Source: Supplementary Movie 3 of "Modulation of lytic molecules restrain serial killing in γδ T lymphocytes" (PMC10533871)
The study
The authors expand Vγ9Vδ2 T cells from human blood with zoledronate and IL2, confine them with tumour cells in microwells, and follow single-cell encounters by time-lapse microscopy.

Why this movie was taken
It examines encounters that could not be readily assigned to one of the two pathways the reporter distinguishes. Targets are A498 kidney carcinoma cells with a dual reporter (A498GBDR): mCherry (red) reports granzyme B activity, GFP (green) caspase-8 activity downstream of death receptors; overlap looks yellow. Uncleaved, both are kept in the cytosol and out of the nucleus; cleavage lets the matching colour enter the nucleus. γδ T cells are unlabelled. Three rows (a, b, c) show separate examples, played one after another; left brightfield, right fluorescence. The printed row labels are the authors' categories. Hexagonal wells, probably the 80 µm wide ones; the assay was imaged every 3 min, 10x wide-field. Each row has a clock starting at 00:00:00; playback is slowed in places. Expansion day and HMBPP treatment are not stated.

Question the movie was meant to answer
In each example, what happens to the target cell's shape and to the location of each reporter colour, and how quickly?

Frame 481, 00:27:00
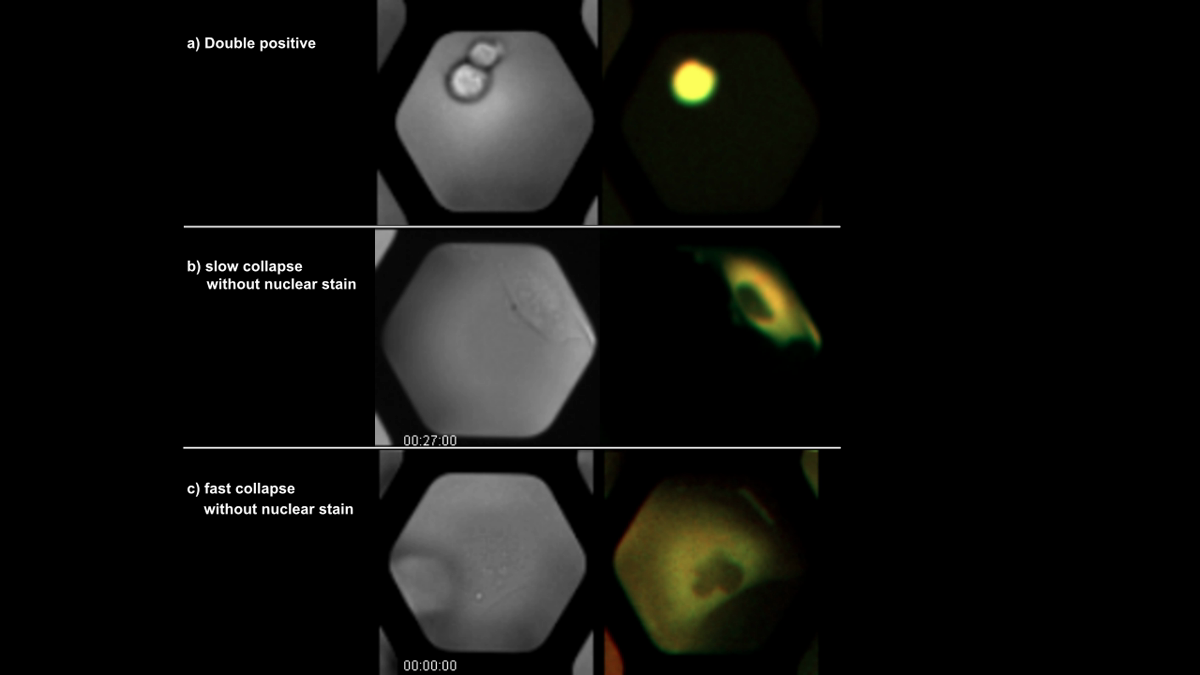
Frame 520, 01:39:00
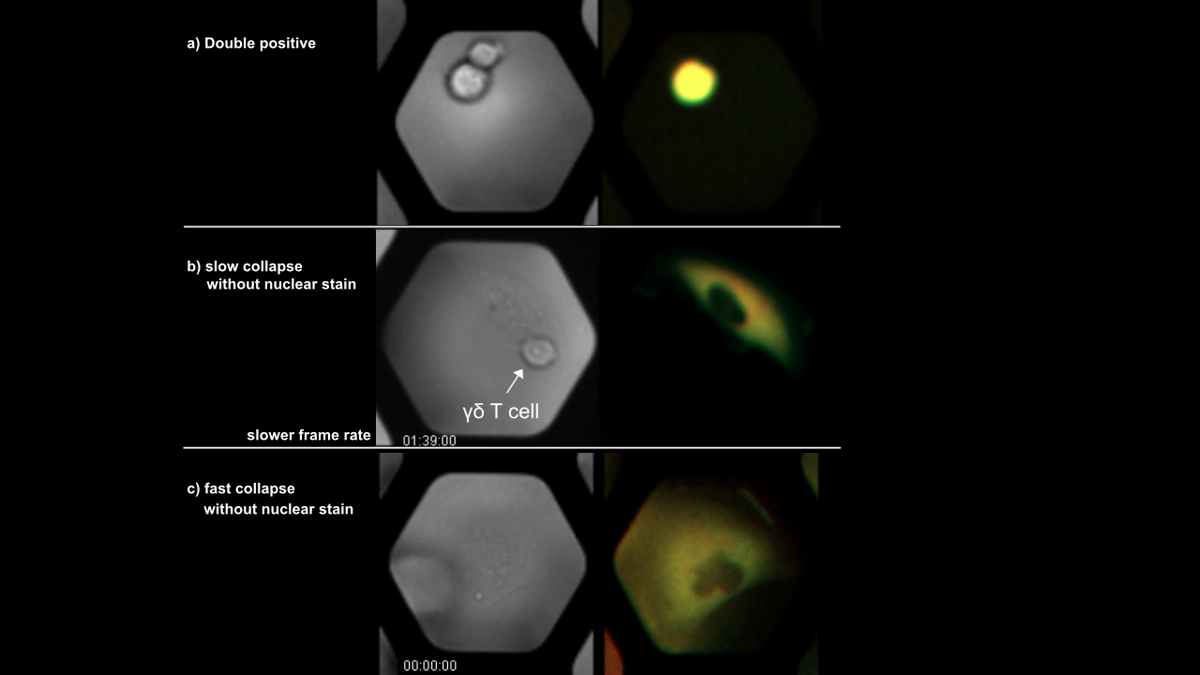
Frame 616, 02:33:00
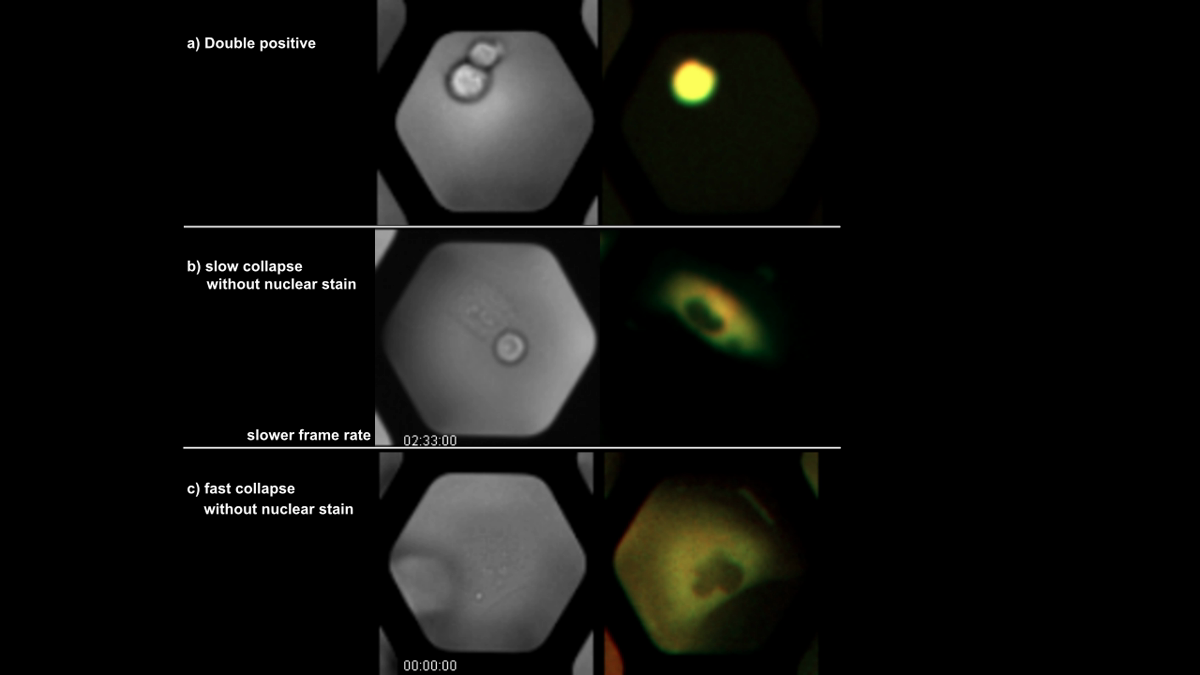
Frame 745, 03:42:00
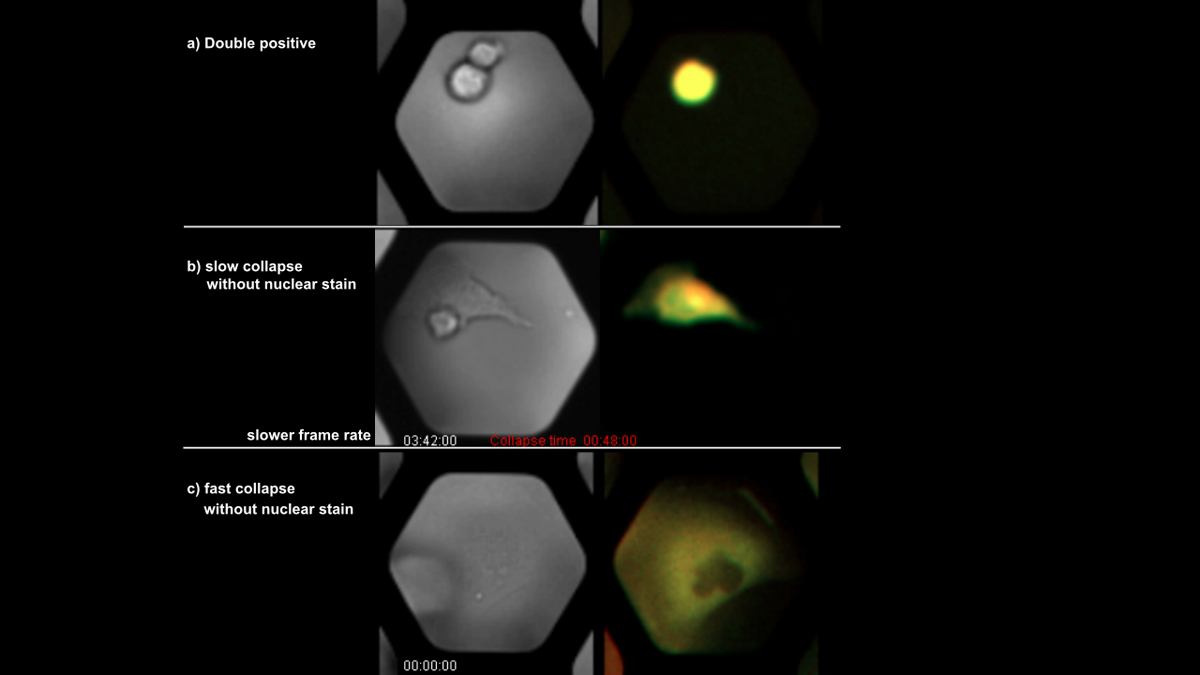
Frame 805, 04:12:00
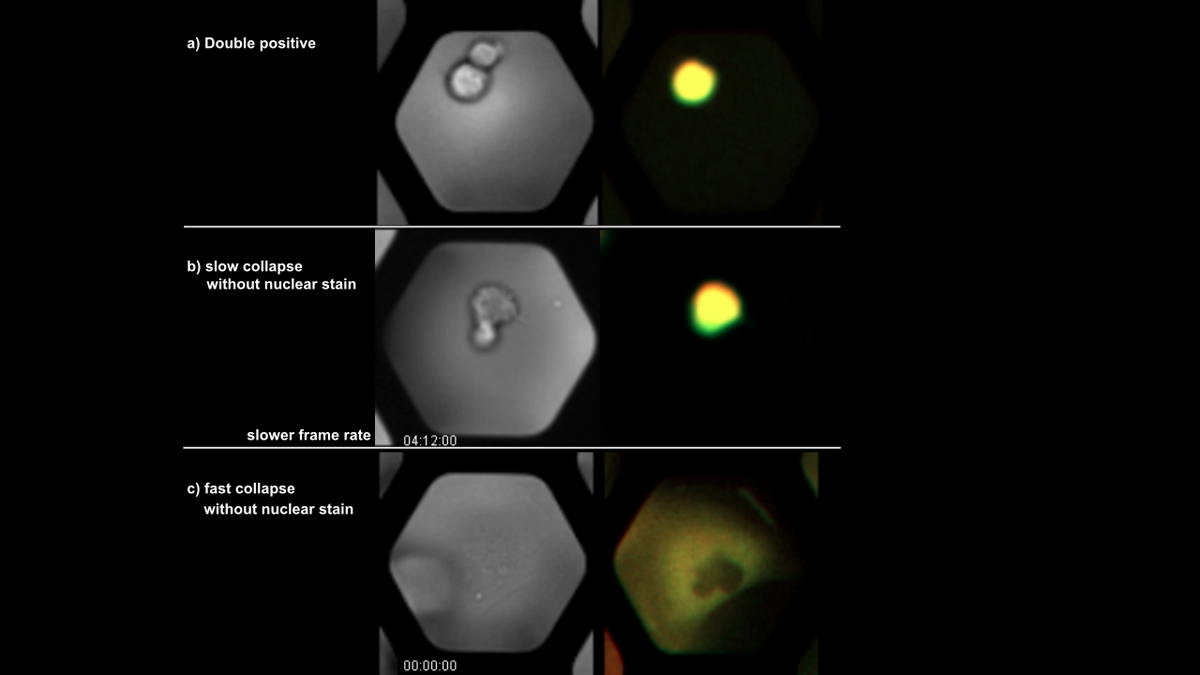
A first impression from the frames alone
A cell labelled 'without nuclear stain' fills its nucleus with both reporters before it collapses. Seen: between 02:42 and 03:18 the nuclear gap fills in both channels, reaching about 0.7 (mCherry) and 0.85 (GFP) of the surrounding cytosol, and is near parity by 03:39. Neither reporter overtakes the cytosol. The T cell's hole stays dark over the same period, which argues against blur or thickening. Inference: loss of the nuclear barrier would admit uncut reporters to parity. Simultaneous granzyme B and caspase-8 cleavage is also possible. If it is a leak, then double-positive cells such as a, which also stays near parity, and 'no stain' cells could be the same death scored differently. That would affect how reporter phenotypes are assigned.

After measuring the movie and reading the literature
A 'no nuclear stain' death fills its nucleus
One tumour cell filed as dying 'without nuclear stain' slowly fills its nucleus with both sensor colours before it shrinks; why this happens is untested, but a general loss of nuclear exclusion fits somewhat better than two enzymes cutting at once.

What could not be tested comes first: there is no uncleavable reporter, nuclear marker, confocal section or inhibitor, so the cause stays open, and the finding rests on one cell.

In this reporter, red in the nucleus means granzyme B and green means caspase-8. Of the two cells labelled 'without nuclear stain', one (row b) fills its nucleus with both colours while still flat. The other (row c) collapses between two images and keeps a dark spot.

In row b, from clock 02:27 to 03:18, the nucleus rises from 0.15 to 0.90 of median surrounding cytosol in mCherry and 0.37 to 0.96 in GFP. Start and end area and total signal match, and the T cell's shadow stays dark. Against this, total mCherry dips about 15% and recovers midway, so focus or height changed, and the nucleus exceeds the thinnest cytosol. Some contribution of overlying cytosol cannot be excluded.

The two colours rise along similar curves (maximum difference 0.085), although rescaling guarantees part of that match. Movie 1a admits only red. Movie 1b is less clean: green dominates but red also rises, from 0.29 to about 0.5. A surviving neighbour stays dark. With recombinant granulysin and no T cell in view, one of two cells measured fills in both colours together within about 20 min; the other fills red first. So synchrony is not a constant mark of that death.

Shared loss of nuclear exclusion is my best reading, at about 55%. It need not be a tear: reporters this small could equilibrate through intact pores if export failed, and 45 min is slow for a large rupture when freed reporter is reported to diffuse in about a minute. Cutting at both sites is the main rival, since it also ends at parity.

The paper already suggests nuclear membrane rupture for this class by analogy with granulysin, yet scores it as lacking nuclear signal, apart from double staining, in Supplementary Fig. 3h. What is added is the mismatch between label and pixels in one cell, with its time course. Nuclear-envelope damage under CTL attack and early nuclear leakiness in apoptosis are known.

The first reader's wider idea, that double-positive and unstained deaths are one process, is not supported: row a fills in about 6 min rather than 45, and row c does not show it. An uncleavable NES reporter with an NLS marker, imaged confocally across many unassigned deaths, would decide.

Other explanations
(a) Both reporters cut (granzyme B plus caspase-8, or late caspases at both sites): about 30%. For: parity is the expected endpoint (PMC6092488); one shared upstream protease cascade could give synchrony; slow entry fits slow cleavage. Against: needs similar rates at two sites. Not testable here.
(b) Export failure through intact pores: inside the 55%. Each reporter is one small fluorescent protein (about 30 kDa, established knowledge). Fits slow filling; 'rupture' is not shown.
(c) Overlying cytosol, thickening, defocus or colour mixing by video compression: about 15%. For: wide-field; bright patch shifts over the nucleus and brightfield changes at frames 610-640; total signal dips and recovers. Against: start-to-end area and total unchanged, dark T-cell hole, dark spot kept in contracted row c, and colours do separate in Movie 1. The T-cell hole tests lateral blur, not cytosol above the nucleus.
(d) Saturation: rejected for frames before 724.

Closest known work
Nearest: PMC10533871 (source, passages read): already proposes nuclear membrane rupture for the slow-collapse class. Left as new: in 1 cell, the label and the pixels disagree, with a time course for each colour.
PMC8410835 (passages read): CTL contact causes perforin-dependent NLS-GFP leakage from target nuclei in 25% of contacts, 75% recovering, median 49 min. Same: killer-cell attack breaches a nucleus. Differs: mouse CD8 cells, outward marker, mostly reversible.
PMC6092488 (passages read): NES-FP reporters with VGPD under NK attack; entry read as cleavage, ratio tends to 1; confocal advised.
PMC7184752 (review, passages read): nuclear leakiness in apoptosis, caspase-dependent and independent, sometimes early.
PMC10476967 (abstract opening only): caspase-trimmed pores become export-defective.

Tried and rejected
Hole detection by reconstruction missed the nucleus because its lower-left rim is thin; replaced by ray maxima. First crops hit row c or brightfield. Row c and Movies 2 and 5 were not quantified. Loss of fluorescence as a way to separate row b from granulysin death: Movie 4 cells end at 0.18 or less of their start and row b keeps its signal, which goes against calling row b granulysin death; but granulysin cell A held its signal for over an hour after filling, so the distinction is weak. Searches found no closer dual-reporter paper than PMC6092488.

